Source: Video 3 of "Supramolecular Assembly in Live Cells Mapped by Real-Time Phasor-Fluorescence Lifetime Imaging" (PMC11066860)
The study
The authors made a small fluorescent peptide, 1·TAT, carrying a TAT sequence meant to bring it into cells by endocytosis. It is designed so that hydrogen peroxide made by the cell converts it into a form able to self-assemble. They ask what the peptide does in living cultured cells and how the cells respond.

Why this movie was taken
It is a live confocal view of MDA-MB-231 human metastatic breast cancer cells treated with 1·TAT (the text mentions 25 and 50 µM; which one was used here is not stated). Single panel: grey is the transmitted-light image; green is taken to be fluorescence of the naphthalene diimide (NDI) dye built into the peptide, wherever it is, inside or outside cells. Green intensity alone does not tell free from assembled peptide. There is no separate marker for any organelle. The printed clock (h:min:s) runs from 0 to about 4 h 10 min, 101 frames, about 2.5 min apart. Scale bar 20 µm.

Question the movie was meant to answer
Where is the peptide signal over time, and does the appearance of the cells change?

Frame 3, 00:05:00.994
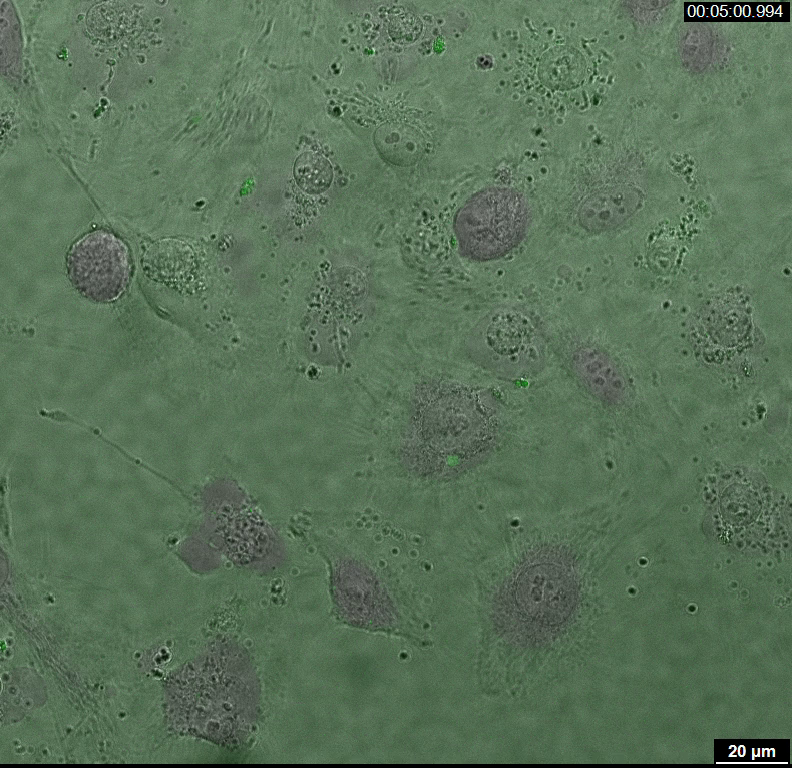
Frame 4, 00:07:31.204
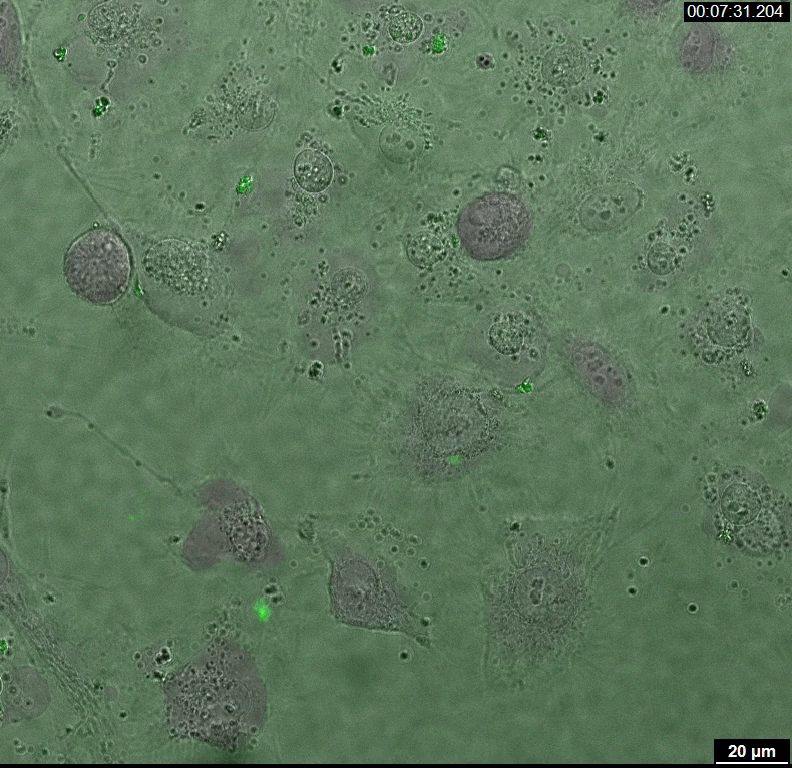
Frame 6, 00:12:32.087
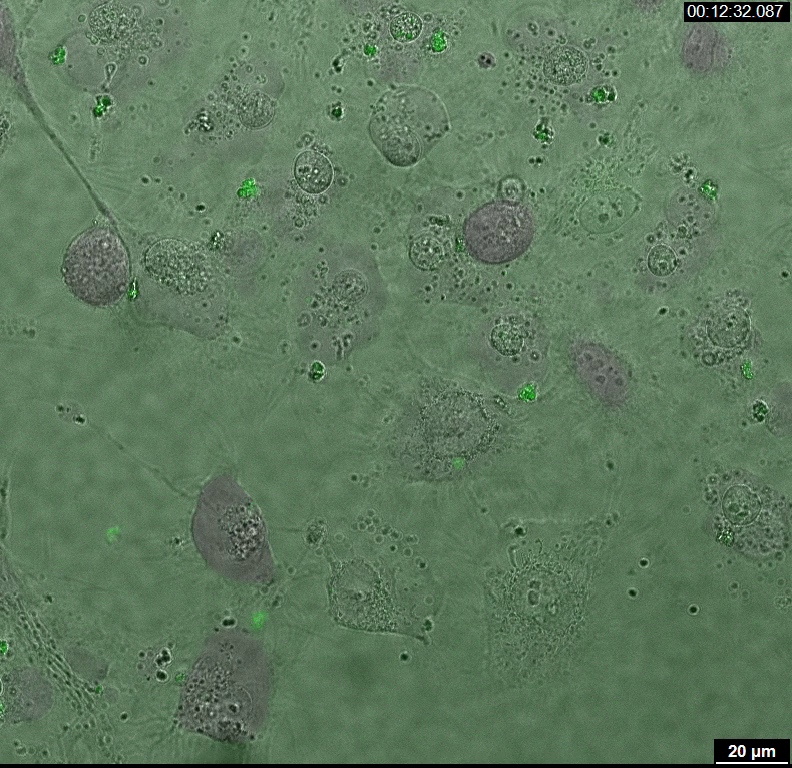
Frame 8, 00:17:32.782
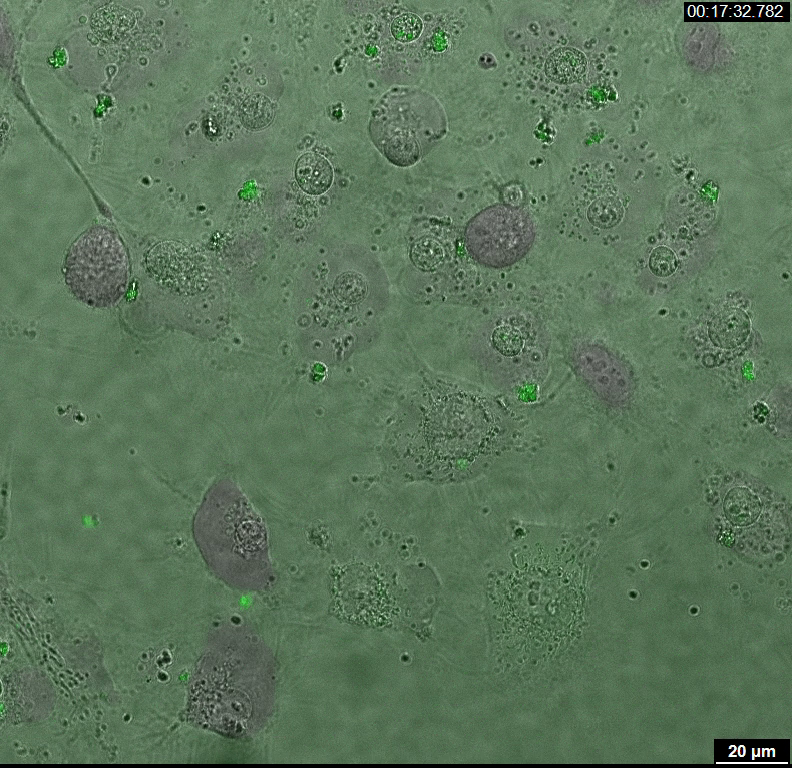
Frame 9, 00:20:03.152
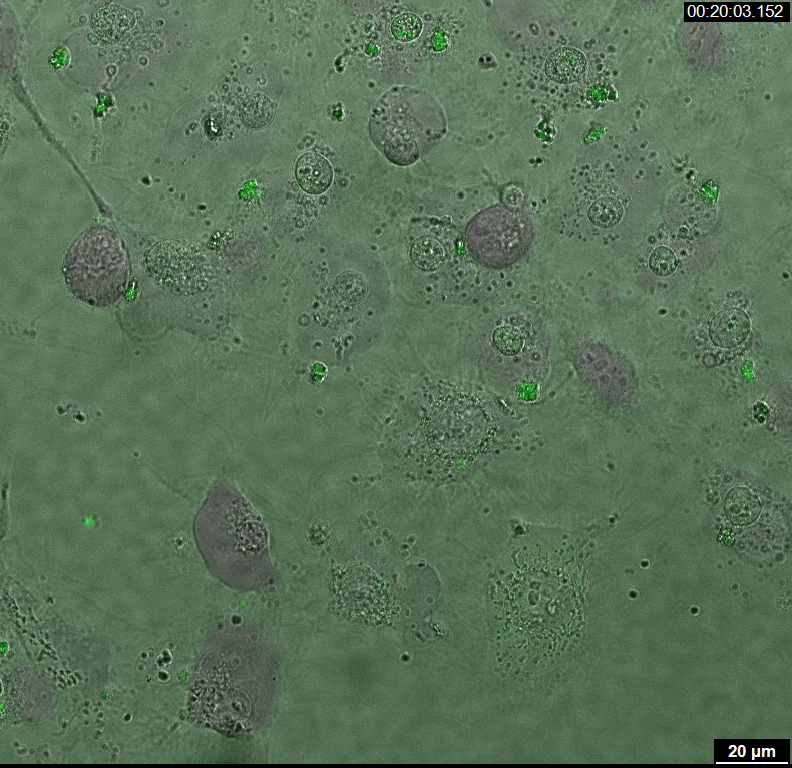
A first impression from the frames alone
A cell that has filled with peptide becomes peptide-poor again for one to two hours, refills, and labels its nucleus only later. Seen: this cell matches the medium at 5 to 7.5 min. It then balloons into a grey body darker than the medium, stays so for over an hour, and is near the medium again by about 2 h 23 min. Its nucleus gains NDI signal only from about 3 h 23 min, in a fast step. Established: cells can reseal membrane lesions through calcium-triggered repair, and pores can pass water and ions faster than a peptide. Inference: the first permeabilisation was partial or partly reversed, and a second barrier at the nucleus, or masked binding sites, failed an hour after refilling. One-way lysis would not dilute the interior. A thicker cell displacing medium from the optical section could account for part of the fall.

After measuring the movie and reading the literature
Some dying cells fill with peptide, then dim
About half of the cells in one movie (9 of 19) filled nearly to the level of the fluorescent peptide around them and then became dimmer for tens of minutes to about two hours; a few in each of two recordings first became brighter than the medium, and the cause of the later drop is untested.

What cannot be said comes first. No impermeant tracer, z-stack or repair marker exists, so resealing is untested, and the named cell itself never clearly exceeds medium.

The observation stands. With the intact rounded survivor at 0 and medium at 1, the named cell reaches 0.98-1.07 at frames 3-4, falls to 0.44 by frame 14, stays there to frame 45 and is back at 1 by frame 69. Its nucleus creeps above medium and then steps to 2.4 at frames 82-84.

It is not a lone case, nor universal. Of 19 automatically found cells, 9 fill to at least 0.8 and then drop; only 3 exceed 1.08. In a separate lifetime recording, 4 of 33 cells exceed 1.15 of medium and then fall to 0.50-0.70, against 0 of 40 medium controls. I had first reported six of six at 1.4-2.0; that used the field mean, which is below medium, and is withdrawn. For the overshooting cells, real entry is shown, because medium seen over a thin cell cannot look brighter than medium. For the others, including the named cell, a change of height or focus may supply part of the early rise.

Why the signal then drops is open. An open cell should equilibrate, so half-medium for over an hour suggests slow exchange across the membrane (inference). The paper's S65 shows ballooned, annexin-positive cells that exclude DAPI, and DAPI-positive ones with peptide in the nucleus. That fits a tight balloon stage before a permeable stage, but is a snapshot and does not show that the balloon had been open before. Swelling may dilute the contents; most of the named cell's loss coincides with ballooning. The diffuse signal does not move to the assembled lifetime classes as it falls, and a nodule beside one cell grows mainly after its drop.

Late on, the balloon dips about 18% as its nucleus lights, with medium steady. This fits limited resupply, but a height change could do it. A separate nuclear barrier is weak: three other cells also brighten after refilling, with lags of about 15-30 min against 55-60 min here.

The paper does not report this sequence in the text or in Figs 3 and 4, S45, S54 and S65 that I viewed. The nearest paper opened, PMC5333355, shows staged peptide entry in yeast with a later membrane failure; PMC11371239 shows peptide damage countered by calcium-dependent repair. What is left as new is overshoot and later depletion in single mammalian cells, in a minority of those counted.

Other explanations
1. Geometry or focus: about 25% as main cause for the named cell and possibly for the cells that reach 0.8-1.0 only (6 of the 9). For: early change of focus or height, drop starts as the balloon appears. Against: cannot give the overshoots (3 of 19, 4 of 33); peaks are asynchronous.

2. Dilution by swelling, about 10%: the main drop coincides with ballooning; against, a little more is lost at constant outline. It still needs a membrane tight to peptide.

3. Quenching or assembly in an open cell, about 15%: against, diffuse signal stays in the red 2.7 ns class as it falls (green+blue to red about 0.02-0.11), though dim short-lifetime pixels may be lost in display.

4. Sequestration in edge nodules: one nodule appears as the bottom-right cell dims, but grows five-fold after the drop.

5. Bleaching in a closed compartment: not tested; it also needs a barrier.

6. A separate nuclear barrier: weak. Lag from refill to bright signal is about 55-60 min here, about 15-30 min in A, B and RL (3 cells).

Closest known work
Nearest opened: PMC5333355, PuroA peptide in living Candida: early entry without permanent membrane disruption, pores and propidium entry about 35-45 min later, then binding to nucleic acids. Same: staged entry and a delayed second membrane failure. Differs: yeast, nucleus labelled first, no overshoot followed by depletion below medium.

PMC11371239 (opened): cell-penetrating peptides damage HeLa membranes; calcium-dependent repair lowers propidium entry. Differs: no single-cell fill, drop and refill in the passages read.

PMC11292251 (opened): nona-arginine enters E. coli in two steps with calcein leakage. Differs: bacteria, no drop in the passages read.

PMC9622947 (abstract only): review of ESCRT repair delaying death.

Left as new: single mammalian cells overshooting medium with a TAT-borne peptide, then falling below it.

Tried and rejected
My first claim that six of six lifetime-movie cells overshoot to 1.4-2.0: withdrawn; the field mean was the wrong reference (23 of 40 medium controls also exceeded 1.3 of it). Global focus or gain as sole cause: rejected, because peaks are asynchronous and medium disks flat. Nodule as sink of the lost signal: mostly grows afterwards. Colour shift to assembled classes during dimming: not seen. Repeated frames: none in main; 177 unique of 310 kept in 007, only those used. A fixed disk first labelled 'dark' in a check is in medium.

